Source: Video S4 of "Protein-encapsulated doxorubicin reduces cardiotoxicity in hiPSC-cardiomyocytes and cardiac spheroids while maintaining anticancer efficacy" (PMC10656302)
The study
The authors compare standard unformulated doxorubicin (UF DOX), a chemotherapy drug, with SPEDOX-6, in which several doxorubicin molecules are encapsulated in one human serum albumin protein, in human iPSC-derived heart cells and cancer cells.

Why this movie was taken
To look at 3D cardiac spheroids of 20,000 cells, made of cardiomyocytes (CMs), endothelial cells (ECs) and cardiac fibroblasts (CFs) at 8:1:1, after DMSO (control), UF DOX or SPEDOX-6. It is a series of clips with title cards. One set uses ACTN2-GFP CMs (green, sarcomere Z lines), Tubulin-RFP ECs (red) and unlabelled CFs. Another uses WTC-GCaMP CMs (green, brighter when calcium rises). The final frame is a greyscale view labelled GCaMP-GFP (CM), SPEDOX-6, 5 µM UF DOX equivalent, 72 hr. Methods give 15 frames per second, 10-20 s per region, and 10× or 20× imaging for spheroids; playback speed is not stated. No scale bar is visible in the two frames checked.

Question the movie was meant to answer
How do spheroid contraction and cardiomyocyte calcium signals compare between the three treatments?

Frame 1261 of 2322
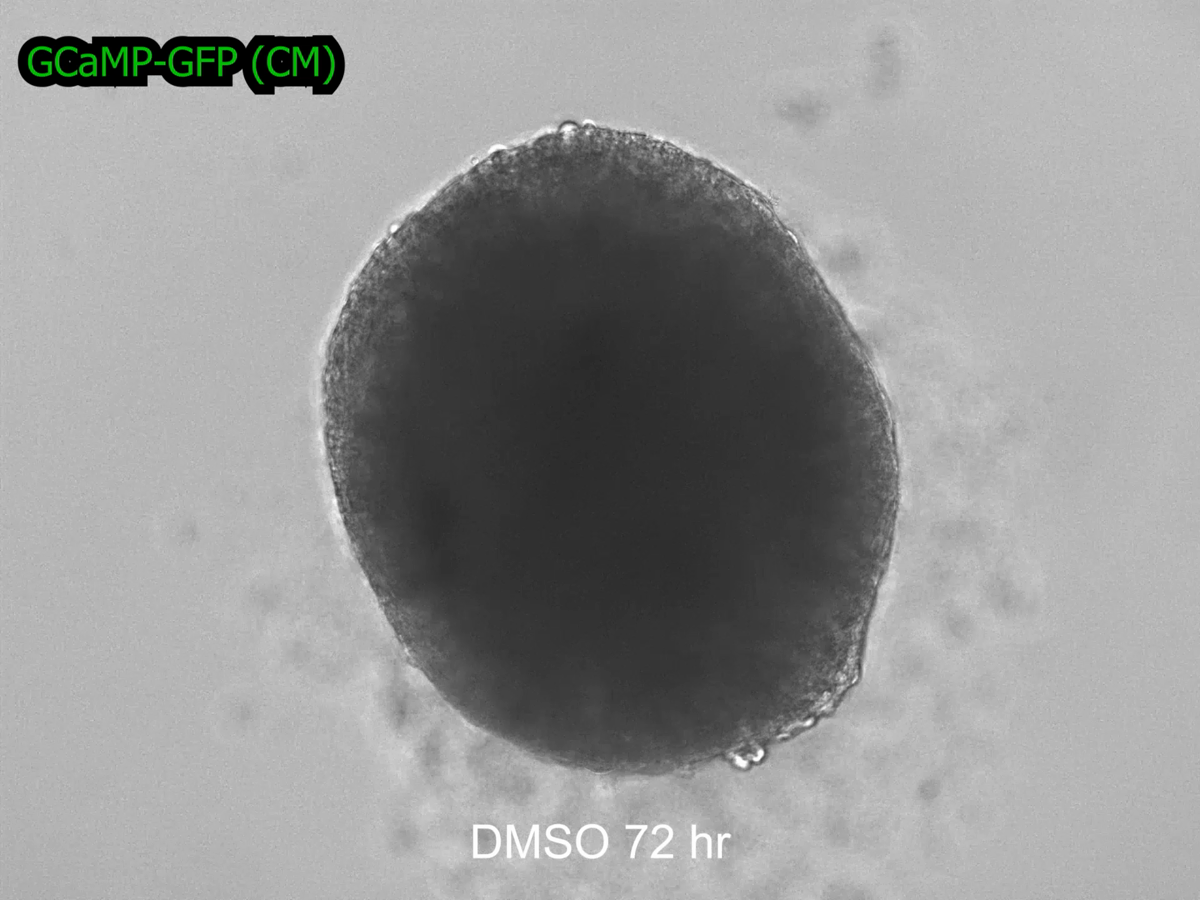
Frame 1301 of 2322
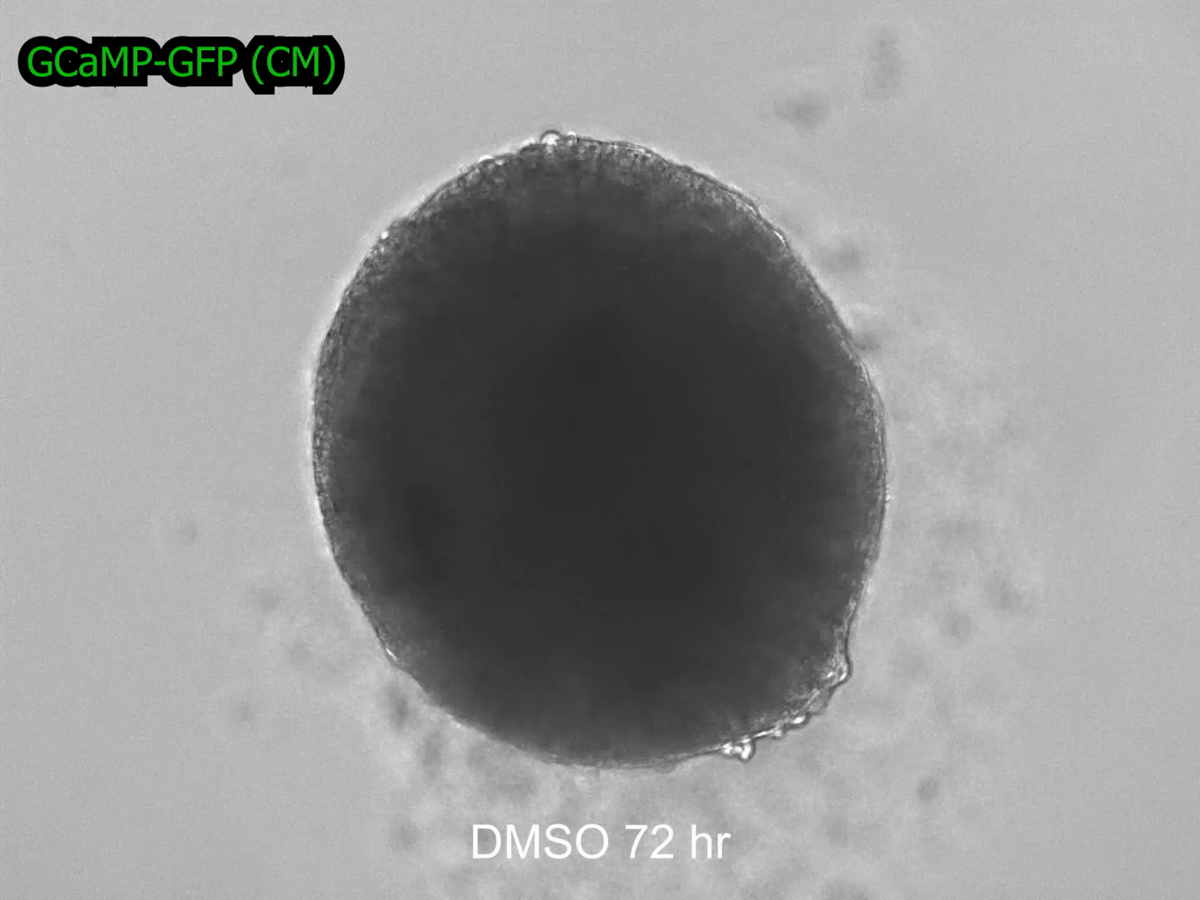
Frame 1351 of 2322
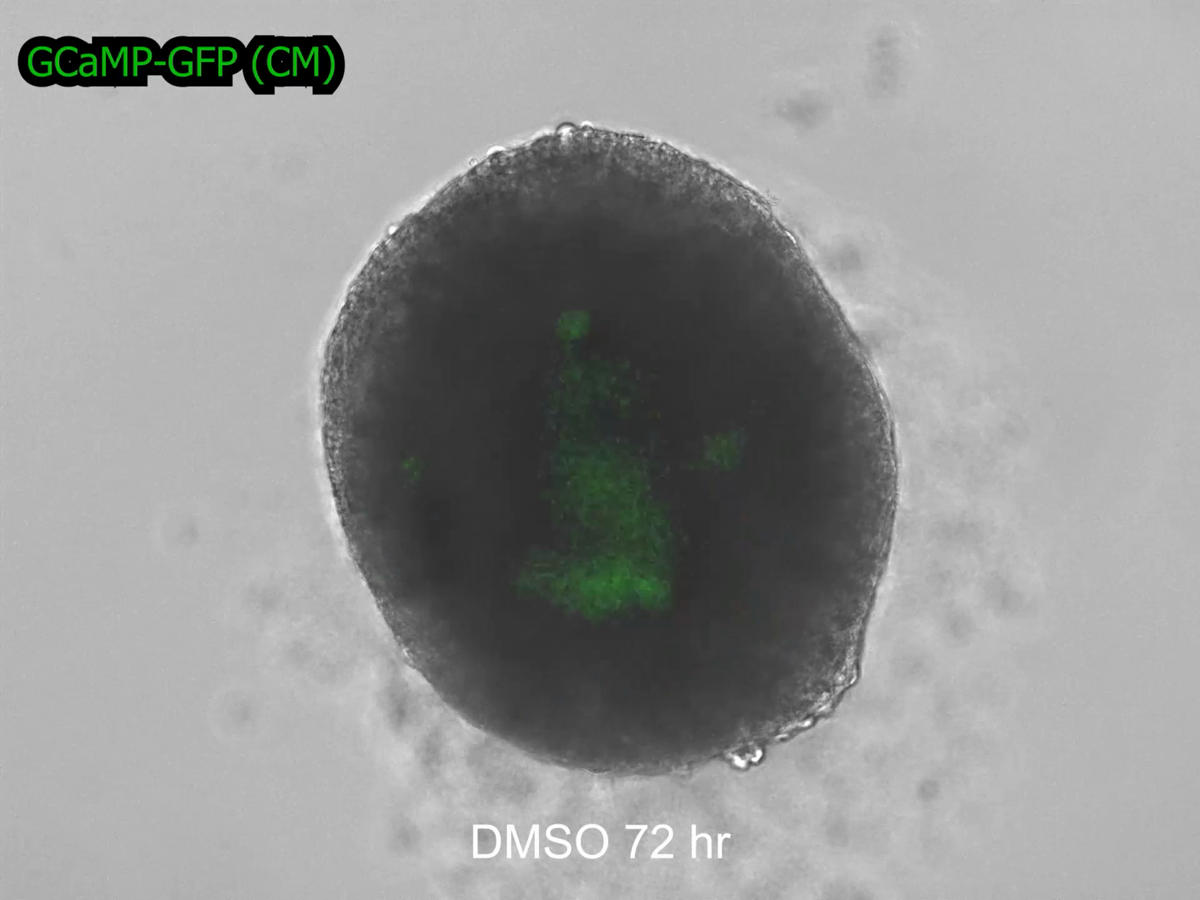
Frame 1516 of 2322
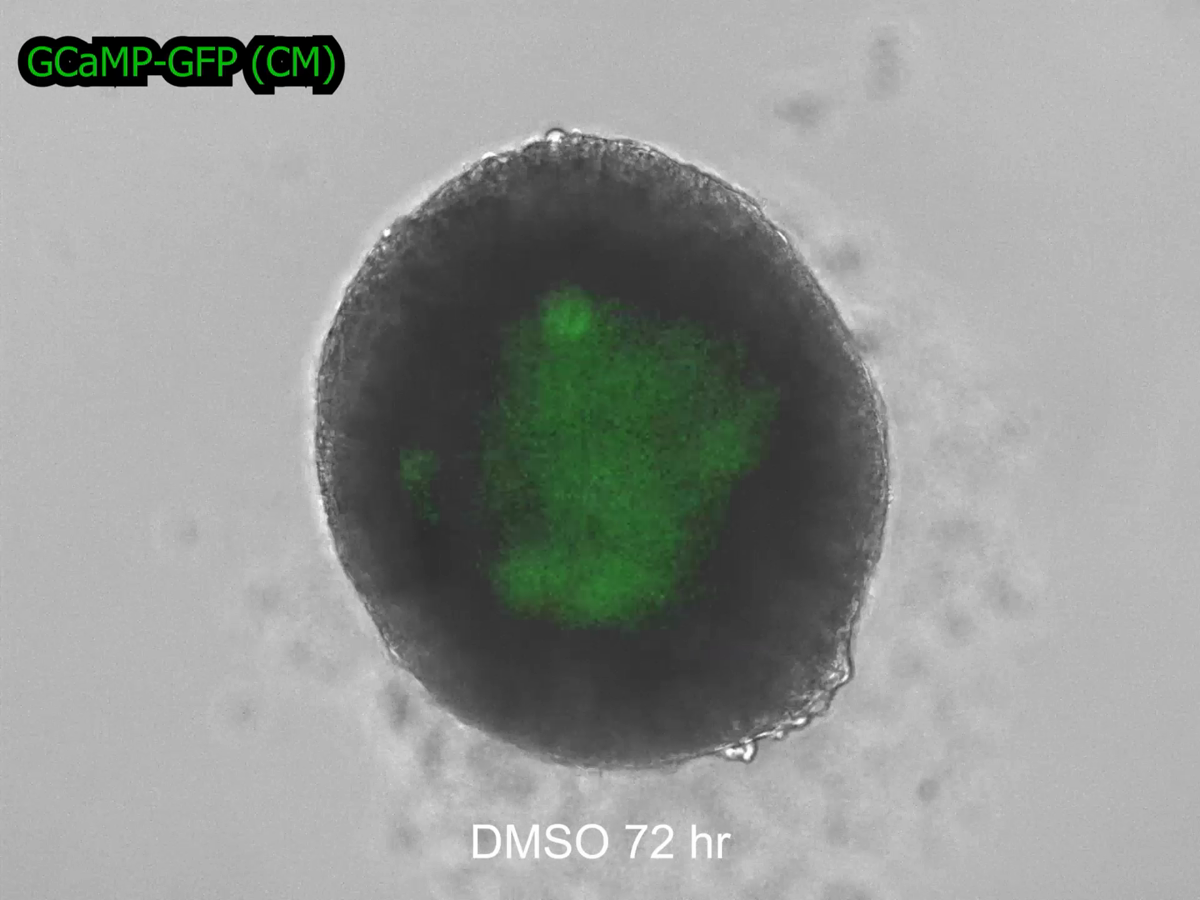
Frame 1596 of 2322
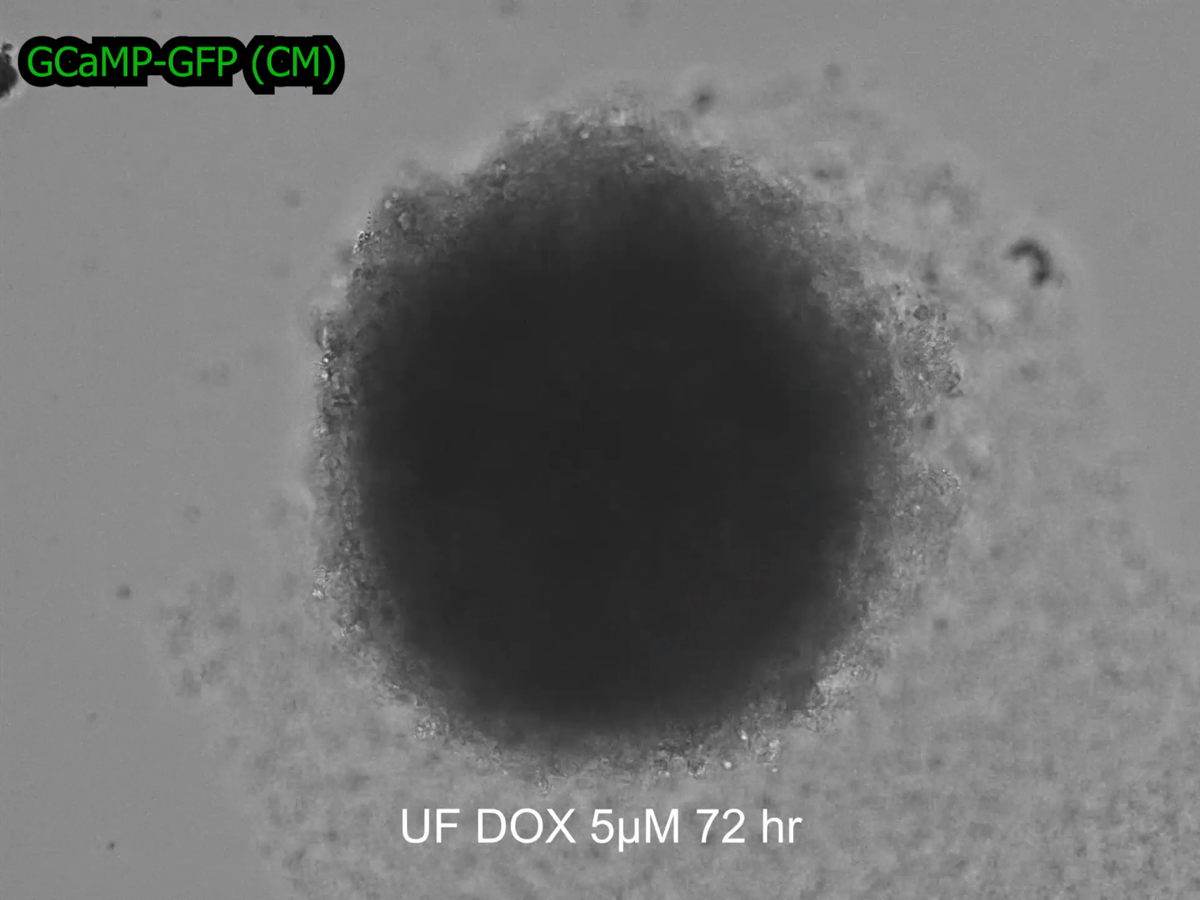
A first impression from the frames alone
Two independent spheroids show the same beat interval of about 212 frames, with near-duplicate second beats. Seen: the DMSO transients start near frames 1304 and 1516, and the SPEDOX-6 transients near 2049 and 2261. The second SPEDOX-6 beat repeats the lobes, residual patches and rim movement of the first (compare 2055 with 2266). Equal spontaneous rates in a control and a drug-treated spheroid would be a coincidence, especially as the ACTN2 set differs about threefold (34 versus 104 frames). Inference: possible causes are equal intrinsic pacing, external pacing, or a recording of about 212 frames replayed to lengthen the clip. Replay would also explain why the last clip, about 28 s at 15 frames per second, exceeds the stated 10-20 s. If replayed, each clip holds one independent beat and recurrence is not shown. Against exact replay, frame 2261 already shows a central patch that is absent at 2051, although frames 2055 and 2266 match well, so a single offset does not fit perfectly.

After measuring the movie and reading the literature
Two similar beat intervals are real, not replays
In this movie one control and one drug-treated heart-cell ball happen to beat at nearly the same interval, and changing debris around them shows that each clip holds two separate beats, not one beat shown twice.

Limits first: each beating calcium-reporter clip holds one interval (2 intervals, 2 spheroids), raw files are unavailable, and why the two intervals are similar cannot be tested here.

The suspicion was that similar intervals and look-alike beats mean a replayed recording. The interval part holds approximately: matching the whole calcium waveform gives 215 file frames for DMSO and 209 for SPEDOX-6 (half-rise 216 and 209). They look 3% apart, although with every fourth frame the onset brackets still overlap at 212-216. The look-alike part holds for shape, not identity: the second SPEDOX-6 calcium peak is 10% lower and rim motion slightly larger.

Debris and background around the tissue give an independent test. In four of four strips (left and right, both clips) frame difference shows no dip at lags 184-244, whereas replays simulated from the same frames dip by about 25-35% at the replayed lag in eight of eight runs. Drift in the SPEDOX-6 clip does not reset, fine texture is uncorrelated at the beat lag, and no seam appears at 1473 or 2117. One compressed control failed, so texture alone would not decide. Both clips therefore most probably hold two separately recorded beats, which look alike because the same coupled tissue fires under the same optics (inference).

The clip-length argument also weakens. Onset to peak takes 12-16 file frames, against 0.24-0.28 s in Figure S2E, suggesting about 50-60 frames per second; transient widths give 40-55 or less, so this is approximate. All are well above the 15 assumed.

The near-equality does not recur in 2 of 2 other spheroid pairs: about 34 against 104 frames in the ACTN2 clips and 80-95 against 213 in Video S3. Video S3 at 30 frames per second reproduces the beats of Figure 4M, cited by the authors for altered beat rate, and their 2D cells also slow (Figure 3A). No pacing is mentioned, but it was not tested directly; unequal playback speeds are not excluded.

Nearest opened paper: the source itself, which plots single GCaMP transients without intervals (Figure S2E). Spontaneous, variable beating in such tissues is known. Left as new: nothing firm. A reader should not compare rates from these two clips. Verdict: near-equal interval real, replay refuted, finding ordinary.

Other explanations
1. Replayed recording. For: look-alike beats, high whole-field correlation. Against: checks. Probability about 0.02.
2. External pacing. For: near-equal intervals; onset brackets overlap at 212-216. Against: none mentioned in the passages of Methods and supplement searched; whole-waveform intervals differ, 215 vs 209; Video S3 DMSO intervals shorten 95, 87, 80, unlike pacing, though that is another recording. Untested directly. Probability about 0.05.
3. Different playback speeds hiding different real rates. For: speed not stated; decay-based scaling against S2E differs between the two clips (about 59 vs 38 per second at half-width). Against: onset-to-peak agrees, and the SPEDOX-6 display is thresholded, which narrows its half-width. Not excluded; about 0.1.
4. SPEDOX-6 spares beat interval in GCaMP spheroids. For: 1 pair. Against: 2 of 2 other spheroid pairs show 2.4- to 3-fold longer intervals, and 2D beat rate falls to roughly 0.6 of control at 72 h (Fig 3A). About 0.08.

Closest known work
PMC10656302 (opened; nearest): same spheroids and treatments. It shows a different pair with unlike intervals (Fig 4M) and single GCaMP transients (S2E). Left over: only that this one GCaMP pair has near-equal intervals, which is not a biological finding on n = 1 interval each.
PMC7284308 (passages read): tri-cellular hiPSC microtissues beat spontaneously; inter-beat interval measured in more than 26 microtissues, and paced where rate was controlled. No SPEDOX-6.
PMC5618030 (passages read): cardiac organoids, 30 BPM baseline, drugs shift rate from 4 to 42 BPM. Different tissue and drugs.
PMC12893397 (passages read): free doxorubicin on 2D/3D organoids; notes that 2D reports on beating rate conflict.

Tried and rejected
- Whole-field correlation as a replay test: the beat dominates it.
- Re-encoded replay control: first run returned nothing; mild compression gave a clear signal (0.23-0.46), strong compression gave negative values, so texture correlation alone is not decisive. Debris test with its own control is relied on.
- The debris control adds simulated noise to decoded frames and is not a full re-encode.
- The left strip of the SPEDOX-6 clip is almost flat with lag, so there the absence of a dip, not drift, carries the argument. 
- Fine GCaMP noise between beats: uninformative, neighbours themselves correlate only 0.02-0.15.
- File frame rate from duplicated or blended frames: inconclusive at every 4th frame.

